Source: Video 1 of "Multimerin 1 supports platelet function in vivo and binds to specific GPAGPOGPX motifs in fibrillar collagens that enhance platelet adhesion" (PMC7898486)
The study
Multimerin 1 (Mmrn1 in mice) is a large adhesive protein stored in platelets and endothelial cells and released on activation. The authors made mice lacking Mmrn1 and tested their platelets in living vessels and on coated surfaces; they also searched for the collagen sequences that bind the protein.

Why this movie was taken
It is the Mmrn1-/- example in a set of three genotypes (Mmrn1-/-, Mmrn1+/-, wild type). A mesenteric arteriole was injured with 250 mmol/L ferric chloride and filmed by intravital epifluorescence microscopy (x32 objective, 0.4 NA) onto videotape. Bright signal in the greyscale image is calcein AM-labelled platelets. Single panel. A tape clock (3:08:15 to 3:40:24) and added labels (4 min to 36 min) give the time, apparently minutes after injury. No scale bar is visible. The "2H" mark is not explained and may be a recorder setting. The genotype comes from the caption numbering, not from a label in the frames.

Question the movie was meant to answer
How do platelets behave at the injured vessel wall over time in a mouse without Mmrn1, and do thrombi form or change?

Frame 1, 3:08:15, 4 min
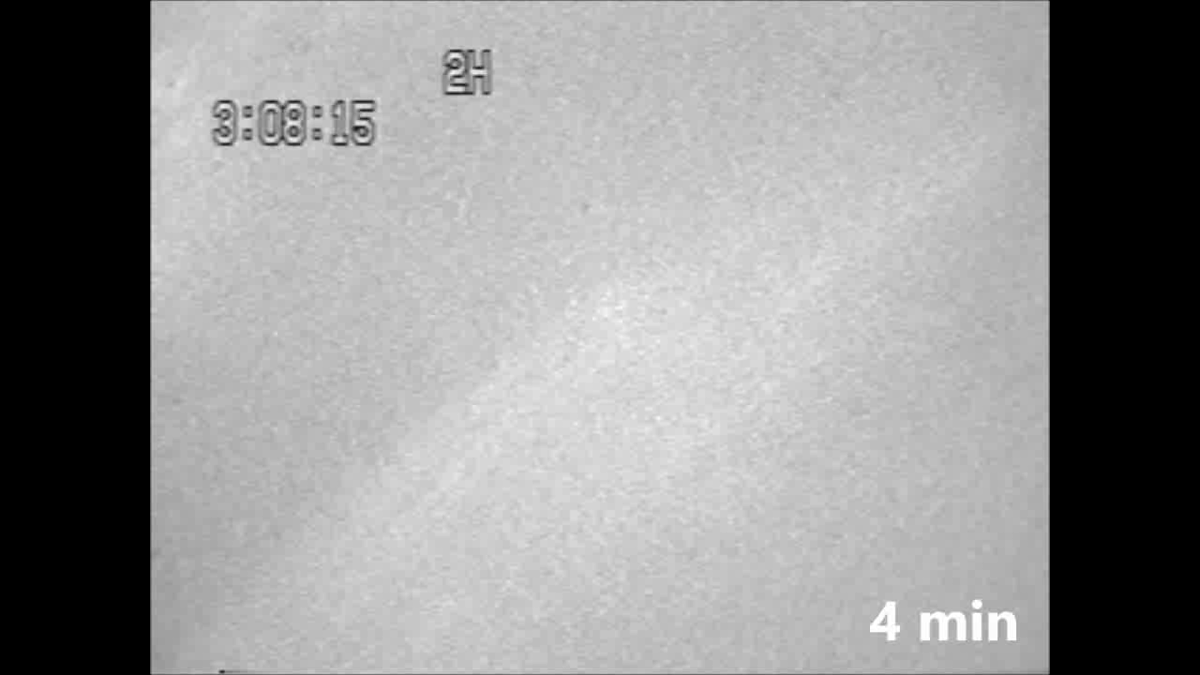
A mesenteric arteriole crosses the field obliquely, its blood carrying platelets loaded with calcein. In an intact arteriole, endothelium keeps platelets from meeting the collagen beneath, and fast flow sweeps them past. Ferric chloride injures the wall chemically. In other work on this model, damaged endothelium, von Willebrand factor, exposed matrix and adherent red cell material all help capture platelets. GPIb slows them on von Willebrand factor, collagen receptors and integrins hold and activate them, and released ADP, thromboxane and thrombin recruit more. Activated platelets and endothelium would normally also release multimerin 1, which binds collagen and von Willebrand factor and supports adhesion at arterial shear [PMC5175582]. This mouse should lack it, so the movie tests whether the remaining adhesive systems can still build and keep a thrombus.

At 4 min, no platelet can be said to have settled: the arteriole shows only as a broad, diffuse glow, as expected from labelled platelets moving too fast to resolve, and no compact mass bulges into the lumen. A faint speckled patch near one wall is probably a fixed bright spot in the optics rather than adherent platelets. The lumen appears unblocked. This early sparseness cannot yet be assigned to the missing protein without the other genotypes.

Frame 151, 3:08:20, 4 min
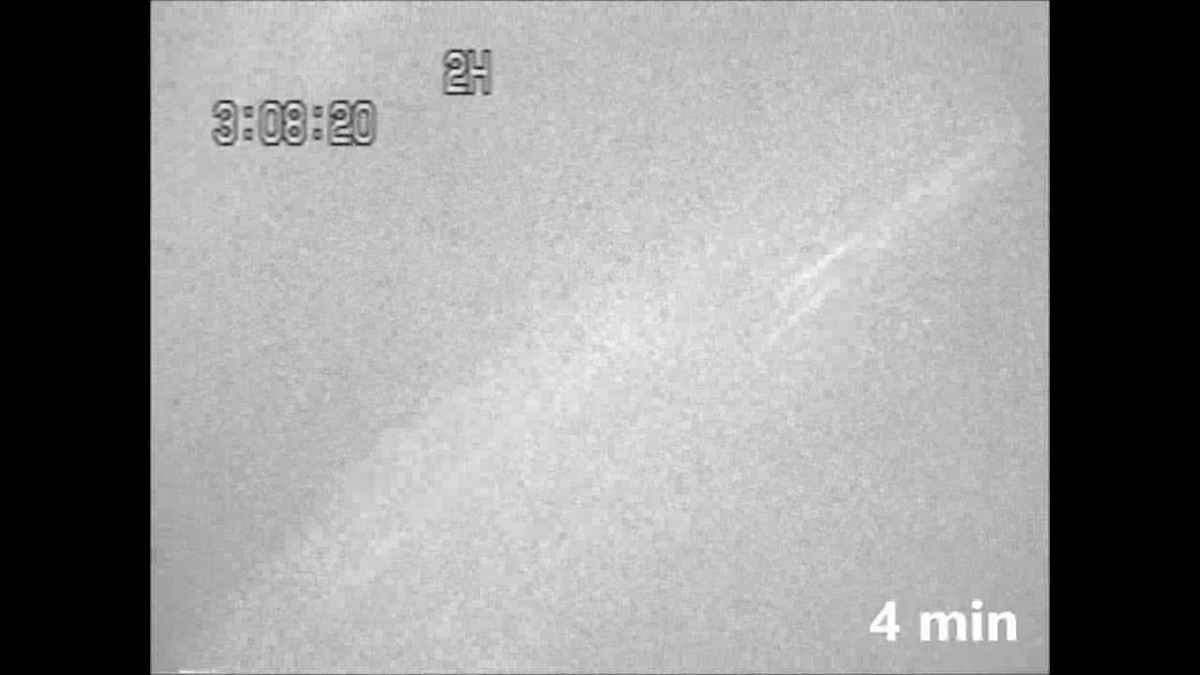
Blood still flows fast through the injured arteriole, and the visible platelets are being carried past the wall rather than captured. Over these five seconds calcein-labelled platelets appear as streaks along the vessel axis, because each travels far during one video exposure. The streaks change from moment to moment, and no compact body keeps its place for even a quarter of a second, so the lumen is open and the wall has not yet captured a platelet in view. One thicker, brighter streak at 3:08:19 is gone by 3:08:20. It could be a small platelet clump, several platelets travelling together, or a cell nearer focus; nothing was seen detaching from the wall, so it cannot be called an embolus.

The faint speckled patch reappears in the same place between passing streaks and never grows or shifts, as a fixed optical spot would, so it is not evidence of adhesion. Exposed collagen and von Willebrand factor may already be present, but any bonds platelets make with them are too brief to show here.

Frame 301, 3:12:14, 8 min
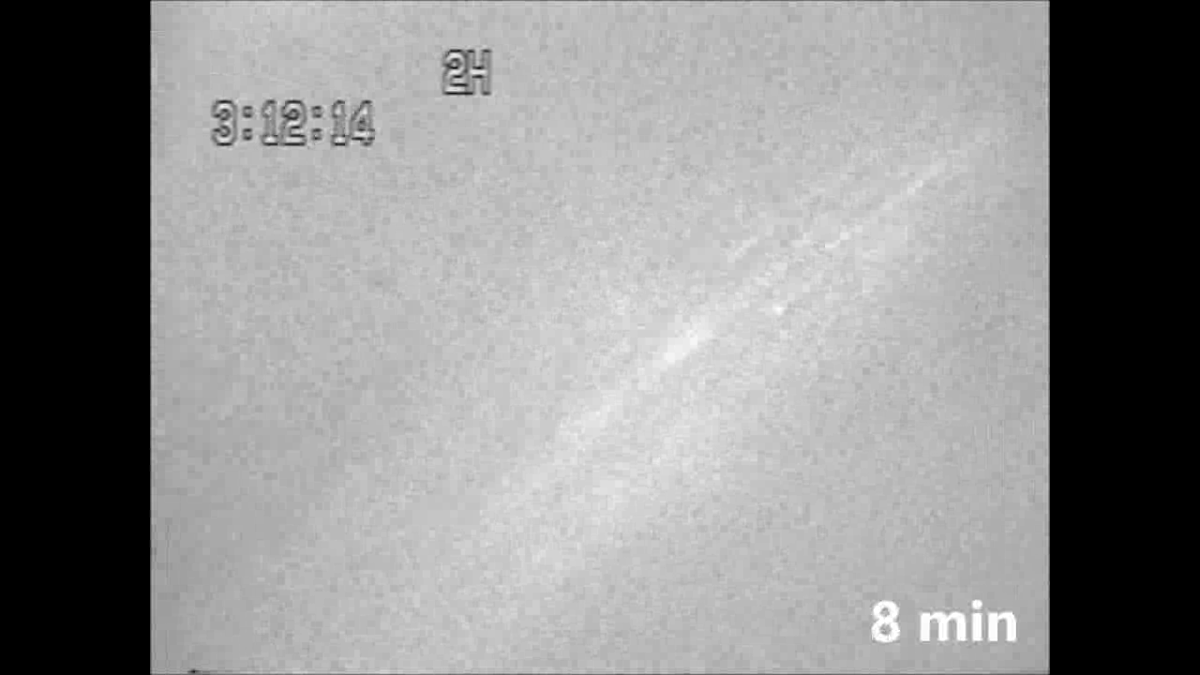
Over the last seconds at 4 min, platelets still race through an open arteriole. Long axial streaks change from one moment to the next, the longest running along one wall, and none stays behind as a deposit. The faint speckled patch stays unchanged in the same place and is probably optical.

The movie then skips almost four minutes, so whatever happened in between is unseen. At 8 min one or a few compact bright points and a short, thicker patch lie along the vessel axis. The points are not drawn out like fast cells, so some platelets have probably slowed or attached, perhaps through GPIb on von Willebrand factor and then collagen receptors and integrins. One frame cannot prove firm adhesion, and the thicker patch may be a passing clump. No large thrombus is evident.

The glow looks narrower in this one frame, but it follows whichever streams of labelled platelets are passing at that instant, so it does not show that the arteriole has constricted.

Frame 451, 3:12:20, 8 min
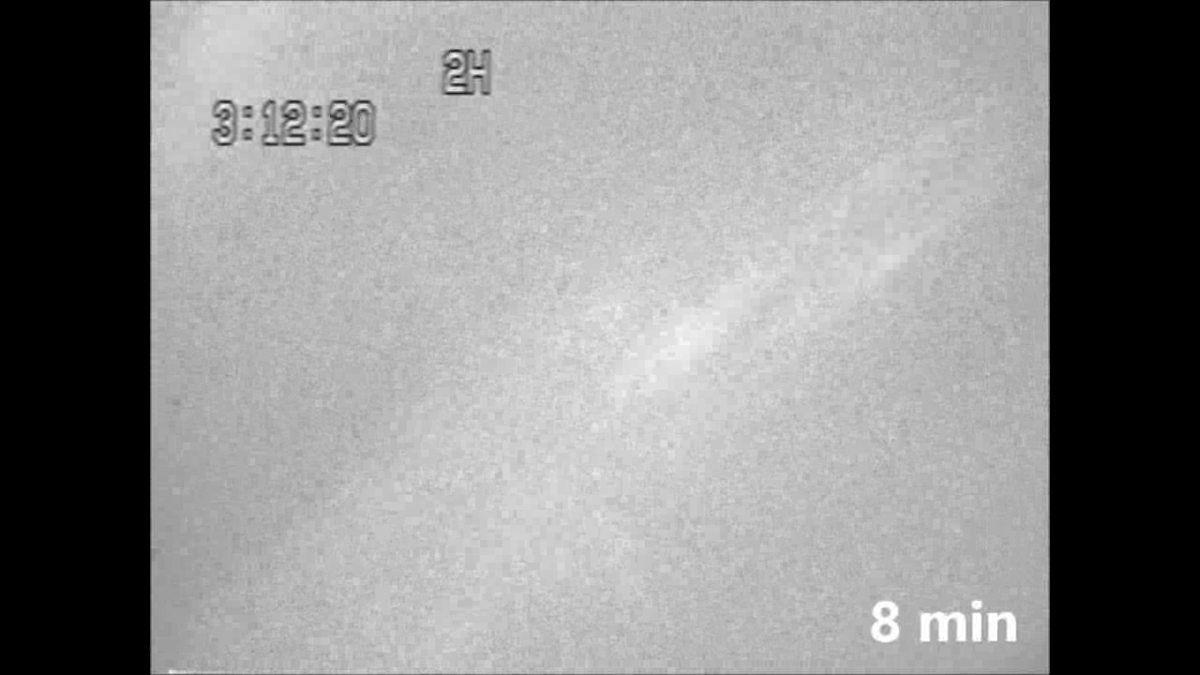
Platelets are still being swept through an open arteriole, and no stable thrombus forms in these six seconds. Elongated bright streaks appear along either wall and in mid-lumen. By 3:12:19 they have given way to an almost even glow, then a broad bright streak crosses mid-vessel at 3:12:20. A thrombus held by integrin-fibrinogen bridges should stay put, so these are most likely cells in transit; the broader ones may be loose clumps or platelets out of focus.

The earlier hint of capture holds for one small body: a compact point seen at 3:12:14 keeps its place for about a second and a half while streaks pass it, then is lost. This is the first body in the movie that seems truly to stop, but its bonds did not last. The thicker patch does not stay. A larger, blurred body at 3:12:15 lingers for only a fraction of a second, too briefly to tell a slow clump from an attached one. No held body gathers others around it.

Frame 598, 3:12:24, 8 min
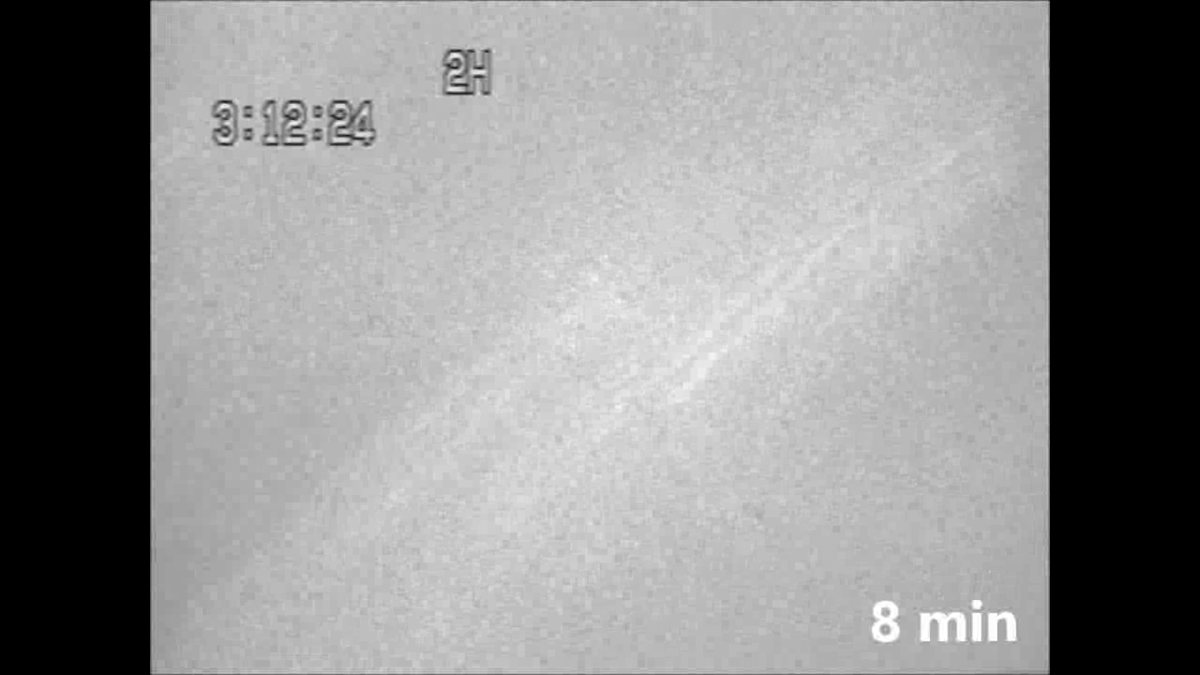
Some labelled cells now pause briefly in the injured arteriole, but none is seen to build a thrombus. A compact bright body near one wall stays for a little over a second from 3:12:20, creeping only slightly along the vessel axis while freely flowing platelets streak past, then is gone by 3:12:22. This is another short-lived attachment, perhaps GPIb on von Willebrand factor with integrins not yet engaged firmly enough to resist shear. In other work, that interaction tethers platelets and lets them translocate but does not hold them firmly [PMC4284388].

At 3:12:23 a larger, rounder body appears near the opposite side of the vessel and stays for about half a second. Only a faint trace remains there at 3:12:24, and then it is lost. It could be a small platelet aggregate or a larger cell carrying calcein, such as a leukocyte; its release was not seen, so embolization is unproven.

Long streaks show that the lumen remains open. Neither body leaves a deposit behind.

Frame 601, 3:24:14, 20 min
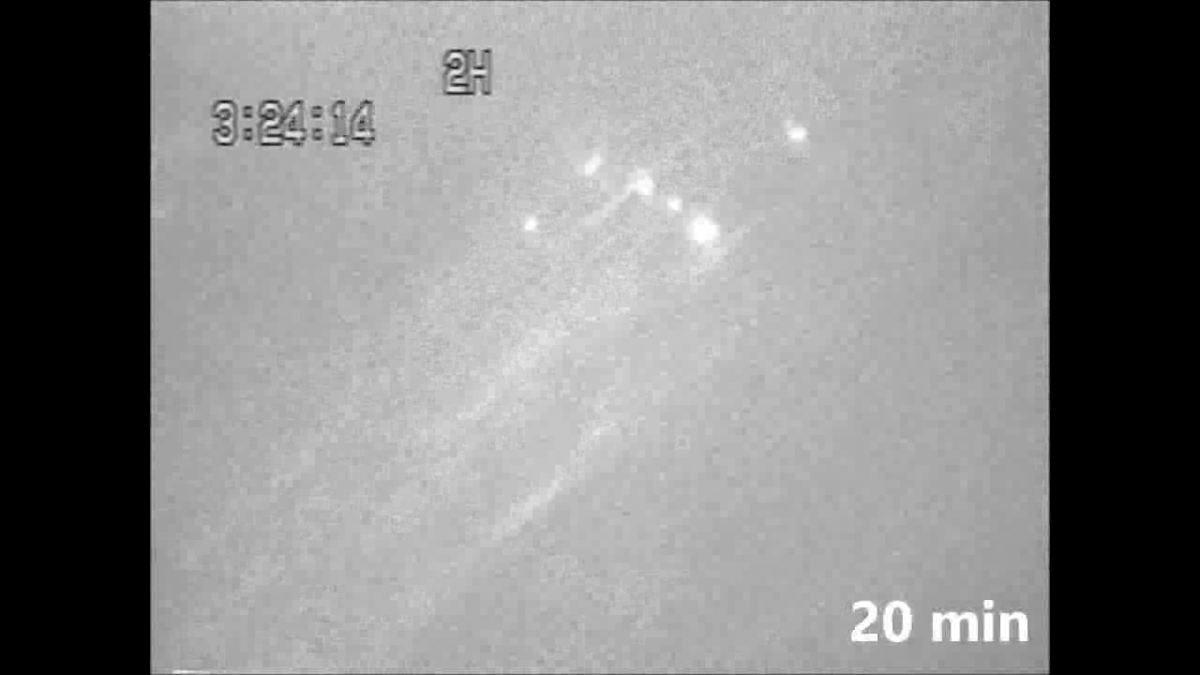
By 20 min the injured wall has probably captured several platelets or small platelet clumps, although the arteriole still carries flow. At the end of the 8 min segment, labelled platelets were still streaking past without leaving a deposit. The movie then skips almost twelve minutes, so when and how the change happened is unseen.

About six compact, intensely bright bodies now lie scattered in and near the vessel, three of them in a row across it. They stay round while neighbouring cells are drawn into axial streaks, so they are slow or attached. Their unequal sizes suggest single platelets alongside small aggregates, probably held by integrins after GPIb and collagen-receptor contact; the largest could instead be a calcein-bearing leukocyte. If they are adherent platelets, capture does not strictly require multimerin 1, but it has produced no visible occlusive thrombus. Refocusing or a shifted field may exaggerate the contrast with 8 min, and one frame cannot prove firm adhesion.

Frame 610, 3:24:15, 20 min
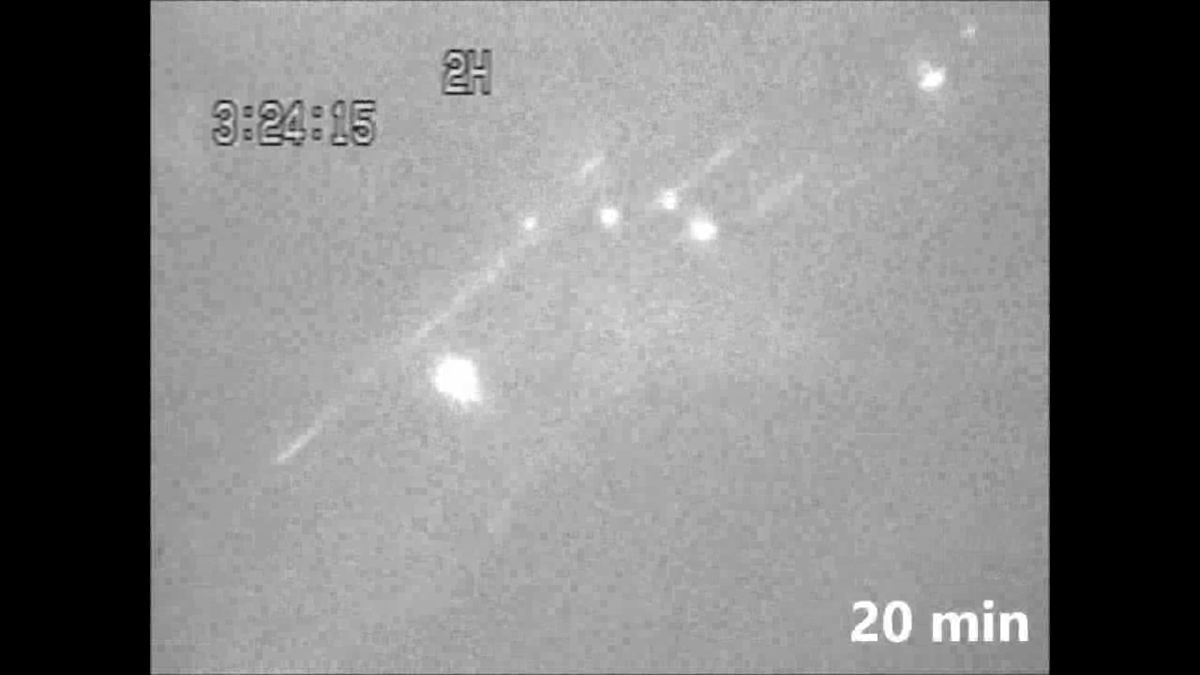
The injured wall is holding several platelets or small clumps while others move on, so capture is real but its bonds vary in strength. Over about a third of a second, the largest of the earlier bodies and two smaller ones keep their places as platelets streak past. This strengthens the case for attachment, although so short a hold cannot show whether integrins have secured them, and flow near the wall is slower. Another body of the row slips a short way along the vessel axis and stops again, as if bonds, perhaps GPIb on von Willebrand factor, broke and re-formed. Its neighbours stay still meanwhile, so movement of the tissue does not explain the slip. The one farther along is lost, and at least two new ones appear beyond it.

A much larger body also appears within the last tenth of a second, shifting only slightly. It arrived too abruptly to have grown there, so it was probably carried in: a preformed aggregate, possibly shed upstream, or a calcein-bearing leukocyte. Whether it has been caught cannot be told from so brief a stay. Its intense signal exaggerates its size. Long axial streaks show that the arteriole remains open.

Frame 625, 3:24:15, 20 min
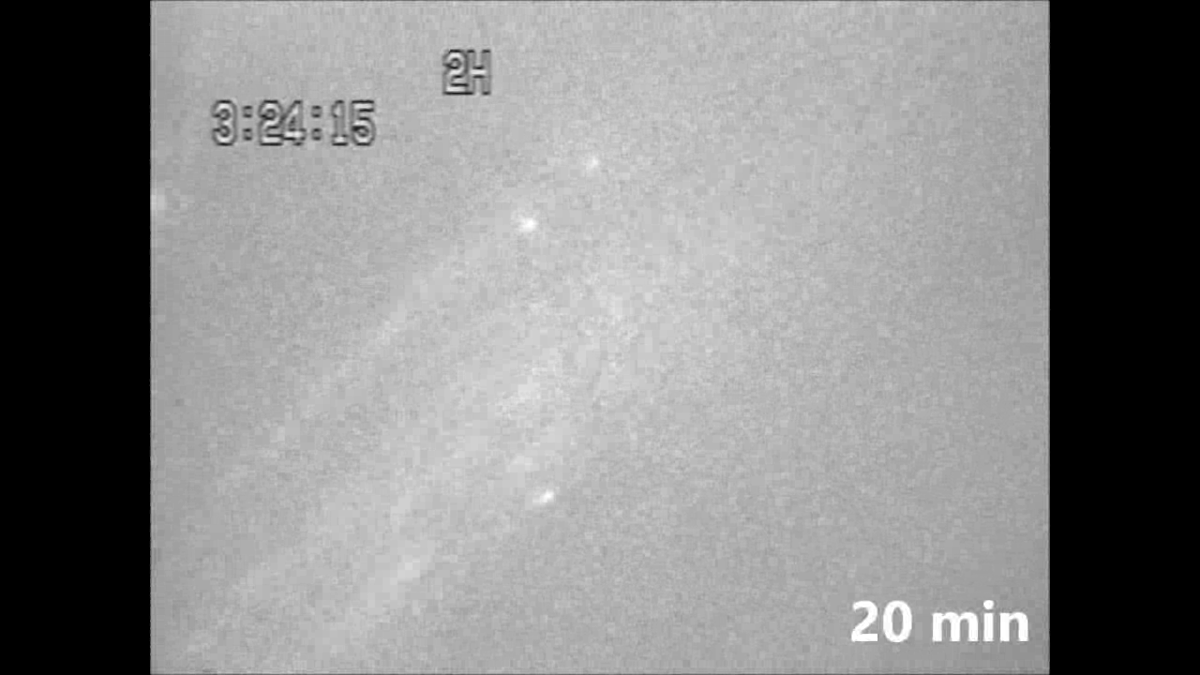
Flow is now clearing the injured wall faster than platelets accumulate on it, so most of these attachments were transient. Within one clock second the largest body disappears first, then the row empties piecemeal and the body farther along the vessel goes too. A new mid-vessel body is caught, holds its place for a fraction of a second and is lost as well. Three small points remain: two along one wall and one newly arrived near the other, probably single platelets or very small clumps.

Because those points stay sharp, refocusing is unlikely to explain the losses. Larger bodies stick out farther into the stream and feel more drag, so weak GPIb or partly engaged integrin bonds probably gave way. Their departure paths are not resolved, so embolization remains an inference. My earlier suggestion of integrin-stabilized attachment was too strong for the larger bodies. Without the other genotypes, this instability cannot be assigned to missing multimerin 1.

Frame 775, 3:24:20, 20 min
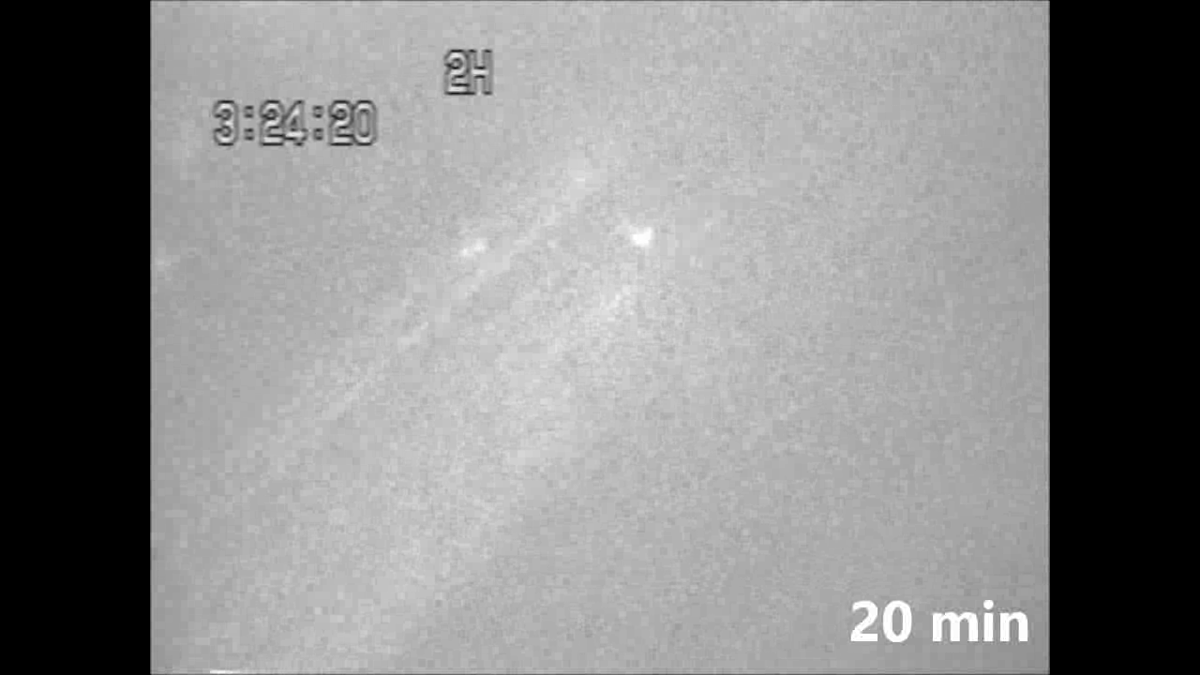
Platelets keep touching and leaving the injured wall, so capture and loss are roughly balanced and no deposit builds. Of the three small points left at 3:24:15, two are gone a second later. The third, held since this segment began, shifts slightly along the vessel and is lost from its site by 3:24:17, after about two seconds. Another point beside it lasts nearly as long and also creeps along the axis. At least sixteen bodies stop for a quarter of a second or more in these five seconds, and those that creep all go the same way along the vessel while some neighbours stay still. That fits slow translocation downstream on GPIb-von Willebrand factor bonds better than tissue movement. Larger bodies also appear at 3:24:16 and 3:24:17, each for a fraction of a second. Later points appear mostly at new sites, although one of those present at 3:24:20 has kept its place for most of a second.

Because small bodies also leave, drag on large clumps cannot be the whole explanation I offered: bonds to the wall are probably weak or short-lived in general, with integrins rarely securing them. Some points may simply be slow cells near the wall.

Long axial streaks, including a broad one at 3:24:19, show brisk flow through an open lumen.

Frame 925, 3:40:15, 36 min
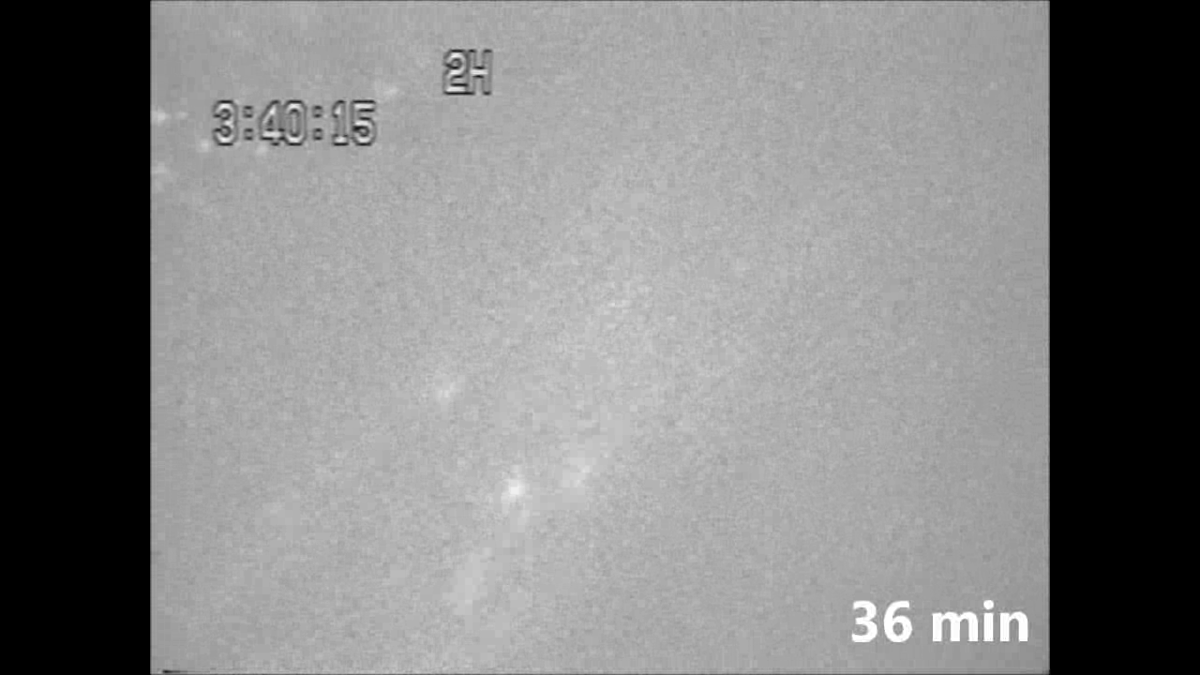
Platelets still meet the injured wall without building a visible thrombus. In the last seconds at 20 min, three large bodies, small aggregates or calcein-bearing leukocytes, appear together in mid-vessel at 3:24:22 and have largely gone by the end of that second, as long axial streaks show fast flow. One small body, probably a single platelet, behaves differently: from 3:24:20 to 3:24:23 it holds for nearly two seconds, then moves along the vessel in short steps for about another second before it is lost. This stop-and-go travel is what GPIb bonds breaking and re-forming on von Willebrand factor would give. A further group of bodies is held at 3:24:24, so capture continues, but at new sites and without a growing core.

The movie then skips almost sixteen minutes. At 36 min the arteriole shows only a dim glow, with a few blurred bodies. At least one stays almost in place for most of a second; others come and go. A few short, faint streaks show that flow continues; fewer labelled cells or poorer focus could explain the dimness. Small points beyond the vessel keep their places, perhaps cells in a neighbouring vessel or tissue.

The faint speckled patch is still at the same field position although the vessel lies differently, which confirms that it is optical.

